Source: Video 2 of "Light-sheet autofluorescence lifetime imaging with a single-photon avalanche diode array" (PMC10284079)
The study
The authors build a light-sheet microscope that measures the fluorescence lifetime of the natural metabolic co-factor NAD(P)H, and test it on cultured cancer cells and in live zebrafish larvae.

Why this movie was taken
It is the intensity-channel view of the live-animal test. An anaesthetised larva, 3 days post-fertilization, had its caudal fin cut about 30 min before imaging and was mounted in agarose in a plastic tube. It is Tg(mpx:mCherry) on the low-pigment casper background. Grey is brightfield; red is mCherry, a cytoplasmic marker of neutrophils (innate immune cells), excited by a light sheet. NAD(P)H lifetime is not shown here. The paper names the transection wound and the notochord in this tail. Single panel, one image every 2 min, printed clock from 0 to 10 min; some movie frames are repeats. Scale bar 100 µm.

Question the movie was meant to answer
Where are the labelled neutrophils in the wounded tail, and do their position, number or shape change over these 10 min?

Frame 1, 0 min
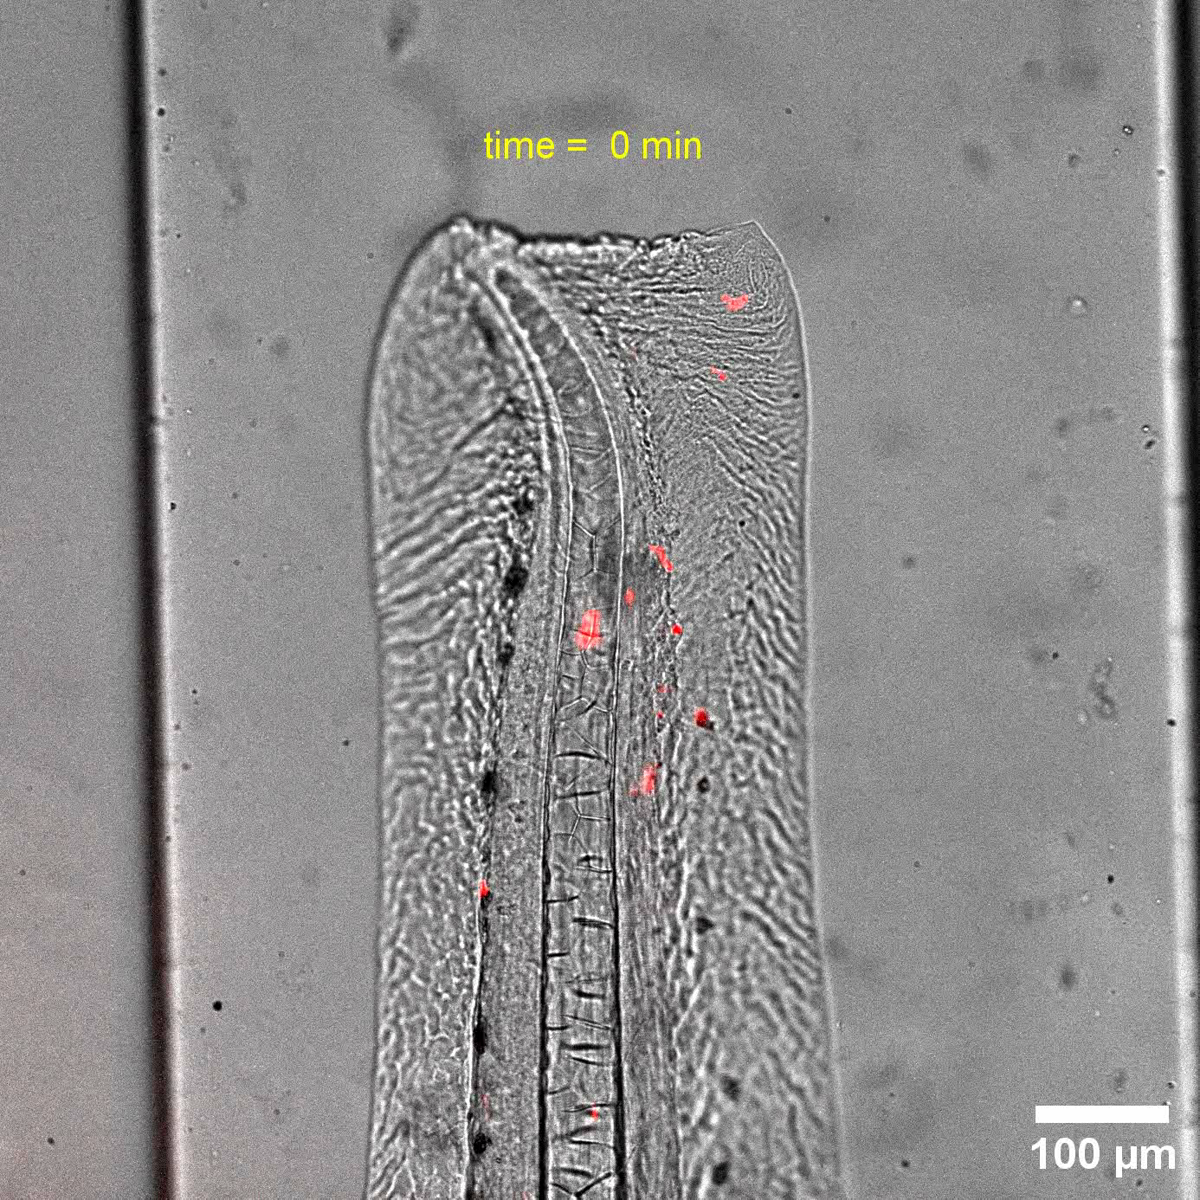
This is the tail of a living zebrafish larva shortly after its fin was cut, with innate immune cells spread between the wound and the deeper tail tissue. The notochord, a rod of large fluid-filled cells in a stiff sheath, supports the tail; muscle flanks it, and thin two-layered epidermal fin folds lie outside. In other zebrafish wound studies, hydrogen peroxide, lipid signals and chemokines from damaged tissue draw neutrophils out of vessels and blood-forming tissue; they crawl through the matrix at several micrometres per minute to kill microbes and clear debris. mCherry made from the mpx promoter fills their cytoplasm, so the movie can test whether they move, change shape or accumulate over 10 min.

About 30 min after injury, the cut edge is still ragged and the notochord bends close to it; fin folds converge toward the edge, probably because tissue is contracting. Only two clear neutrophils lie in the fin near the wound, the closer, branched one roughly 50 µm from the edge. Most labelled cells sit 250–450 µm back, along one flank of the notochord, probably the ventral vessel region. Recruitment therefore looks sparse. The broad signal over the notochord is probably from a cell above or below it, since this view overlays depths.

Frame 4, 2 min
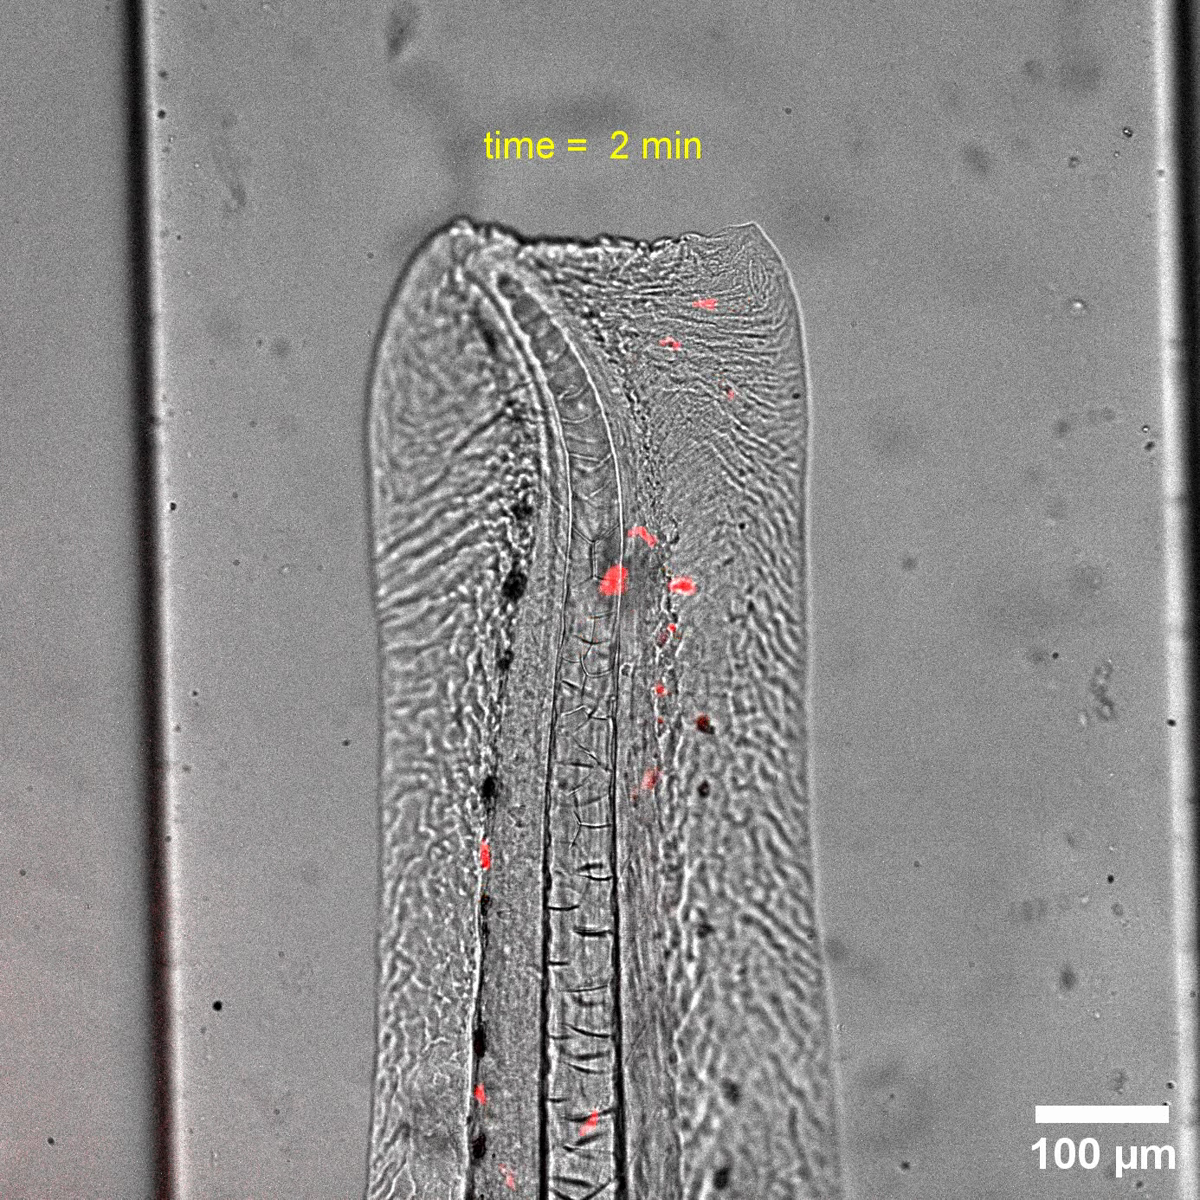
Some neutrophils are now crawling actively while others stay put, so the response is patchy from cell to cell. Pigment cells and notochord shift only about 3–7 µm, and away from the cut, so tissue drift cannot explain the larger moves. The broad signal over the notochord advances about 40 µm toward the cut and now overlaps the sheath, which supports a cell crawling outside the rod. A neutrophil along the opposite flank moves about 25 µm the same way. These speeds, roughly 13–20 µm/min, are at the fast end for crawling; passive carriage or mistaken identity at this interval is possible.

Nearest the wound, the branched cell has probably become the narrow one about 20 µm along the edge, without getting closer. Three labelled cells now occupy this fin, but the sampling cannot show where the extra one came from. Beside the ventral vessel region, the elongated cell nearest the cut bends into an arch and shifts about 20 µm, and another labelled cell appears on the fin side; signals farther back barely move. The signal on a dark pigment cell falls to about a third while the pigment itself looks unchanged, and several other pigment cells give none. Steady pigment autofluorescence is therefore unlikely; a neutrophil there leaving the light sheet would fit.

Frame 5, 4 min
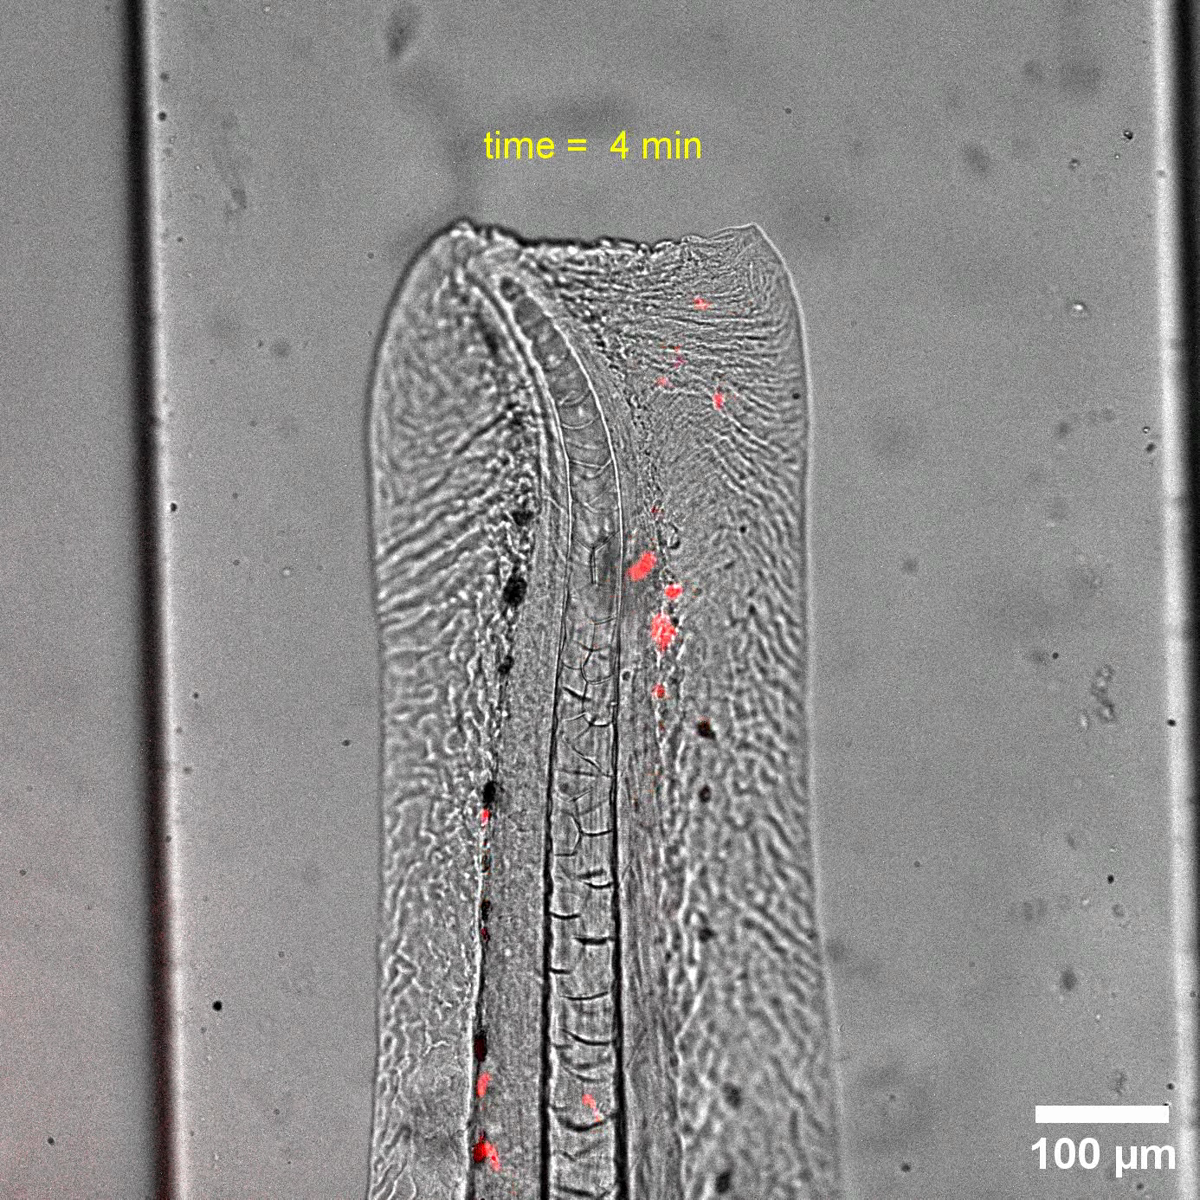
Neutrophils deeper in the tail keep crawling, and the cell along the flank opposite the ventral vessel region gives the clearest case. It advances another 30 µm or so toward the cut, about 15 µm/min in the same direction, which favours sustained crawling over chance mismatching. The broad cell probably moves about 25 µm sideways and clears the notochord sheath toward the ventral tissue. The arched cell lay equally close at 2 min and could instead have rounded up there, so this identity is less secure.

Beside the ventral vessel region, a large labelled cell replaces a small signal, while signal about 110 µm farther back almost vanishes. Cells probably move into or out of the thin light sheet; crawling could not cover 110 µm in 2 min. Much farther back on the opposite flank, a labelled cell moves about 20 µm to the row of pigment cells, and one pigment cell there now carries strong signal.

Near the wound, the leading cell shortens but stays about 50 µm from the edge, and the middle one breaks into faint spots, perhaps thin parts of one stretched cell. No accumulation is visible. The signal on the ventral-side pigment cell has nearly gone.

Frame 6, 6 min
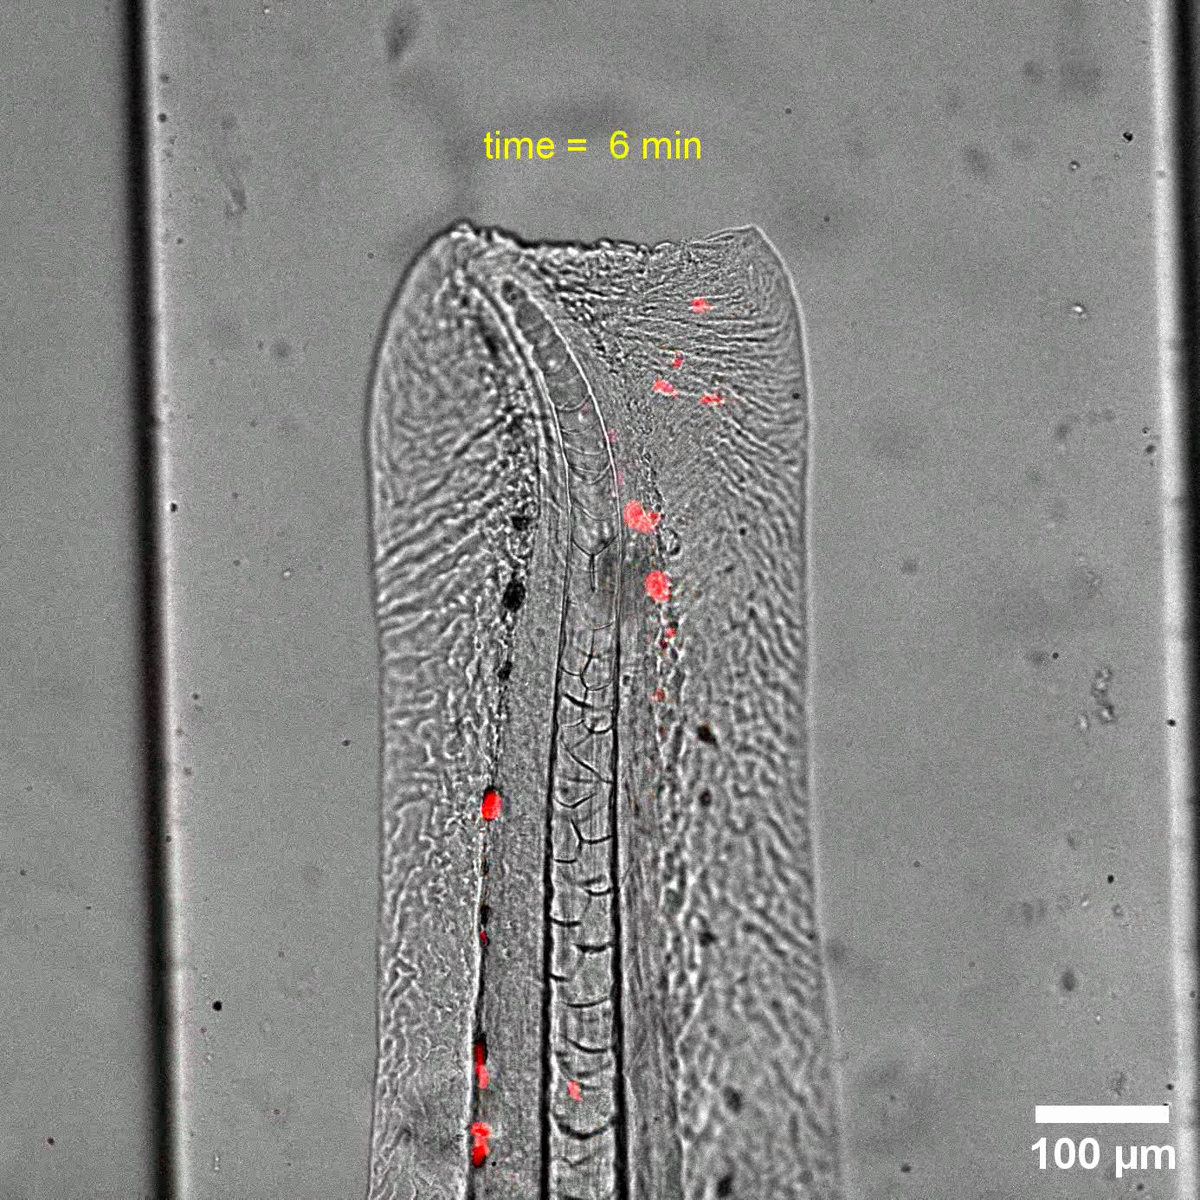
Two large neutrophils beside the ventral vessel region now appear to crawl in parallel toward the wound, the clearest sign so far of directed migration. If matched correctly, the broad cell outside the notochord and the large cell behind it each advance about 35 µm, or 17 µm/min, while nearby notochord walls slip only about 4 µm the other way. If the broad cell is the same one throughout, it has turned back along the tail after its sideways step. A shared wound cue could guide both, though a common tissue path, or other cells entering the sheet, could look similar.

On the opposite flank, the labelled cell nearest the cut advances only about 10 µm onto a dark pigment cell that gave no signal before. It looks larger and brighter, partly because mCherry stands out against the pigment, and perhaps also because more of the cell lies in the light sheet.

Near the wound, the leading neutrophil still holds about 50 µm from the edge. The cell farthest back in this group stretches sideways, and the middle spots now look more like two separate cells, so my one-cell reading weakens. Nothing has reached the edge.

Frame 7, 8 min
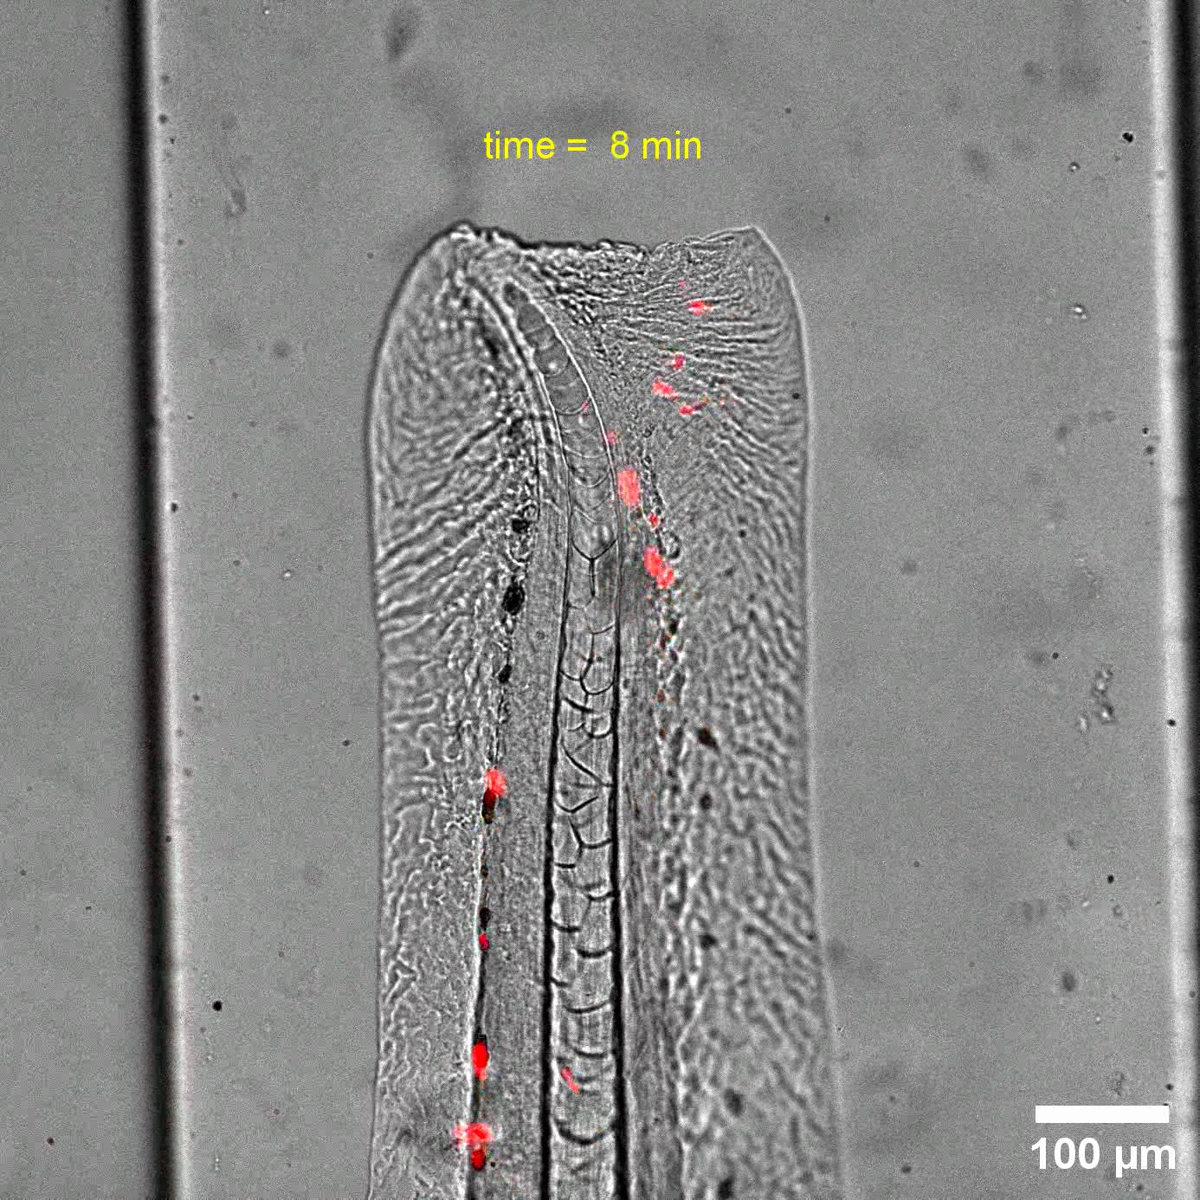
The two large neutrophils beside the ventral vessel region keep crawling toward the wound, but no longer in step, which with the tissue slipping the other way argues against drift carrying both. The front cell lengthens along the notochord sheath and advances about 20 µm, uncovering a small labelled spot where it was. That spot was already a separate lobe at 6 min and has not moved, so it is probably a stationary neighbour. The rear cell gains only about 15 µm and becomes two-lobed, either by stretching or because a second cell now touches it. Two faint labelled spots also become visible along the sheath ahead of the front cell, roughly 120–150 µm from the cut; whether they crawled there or entered the sheet is unclear.

On the opposite flank, the leading neutrophil moves roughly 15 µm off the pigment cell, continuing toward the cut, but signal stays on the pigment. Farther back, another neutrophil has closed on a pigment cell and now overlaps it.

Near the wound, the cell that had stretched sideways now lies about 20 µm nearer the notochord with a faint trail behind it, probably a protrusion followed by rear retraction. It gains no ground on the edge, so proximity alone does not ensure wound-directed movement. The bright leading cell stays put; a faint new signal about 30 µm from the edge could be its thin process or another cell entering the sheet.

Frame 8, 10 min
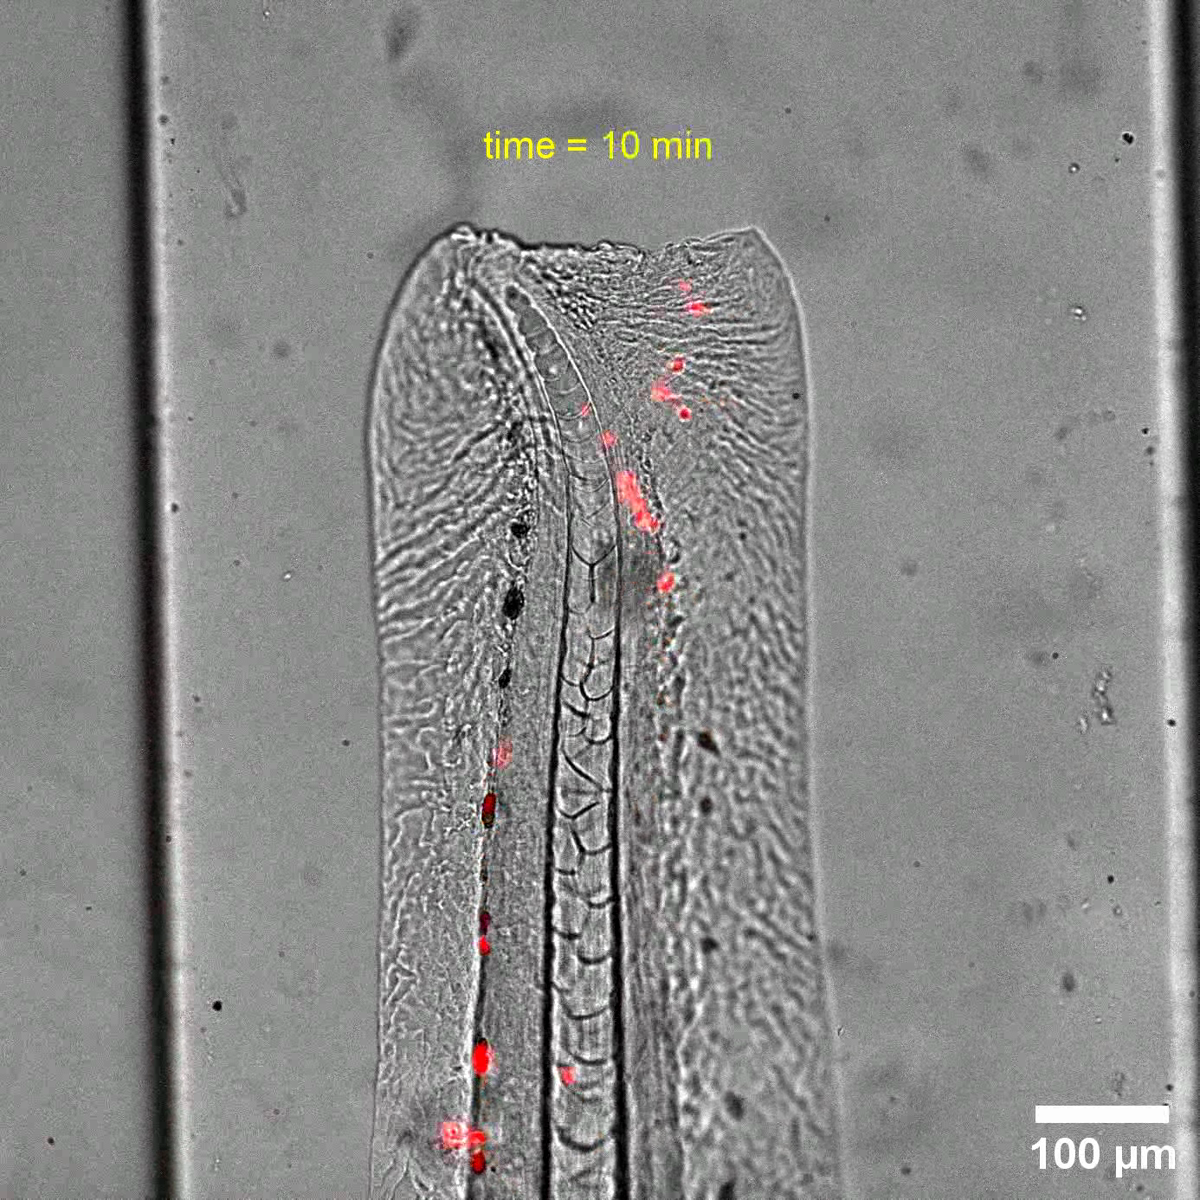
The rear neutrophil beside the ventral vessel region has probably caught up with the one ahead, which pauses: with the stationary neighbour, their signals now form one chain along the notochord sheath. This fits a crawl of about 35 µm, or 18 µm/min, though the front cell stretching backward while another leaves the sheet could look similar. A compact cell remains behind, so the two-lobed shape at 8 min was probably two touching cells. Ahead of the chain, the two small signals along the sheath brighten without moving nearer the cut.

On the opposite flank, the leading neutrophil advances another 20–25 µm toward the cut and dims, perhaps partly leaving the sheet. Signal persists on the pigment cell behind it, perhaps another neutrophil or a part left behind. A second neutrophil stays on the pigment cell it reached farther back. Much farther back, labelled signal reaches about 10 µm further sideways, as a brighter rounded lobe some 25 µm into the fin, so movement is not uniformly wound-directed.

Near the wound, the previously stretched cell rounds up. The faint signal 30 µm from the edge brightens, favouring a real cell or process, while its neighbour holds position. Over 10 min, individual cells approach, but none clearly reaches the edge and no cluster forms there.

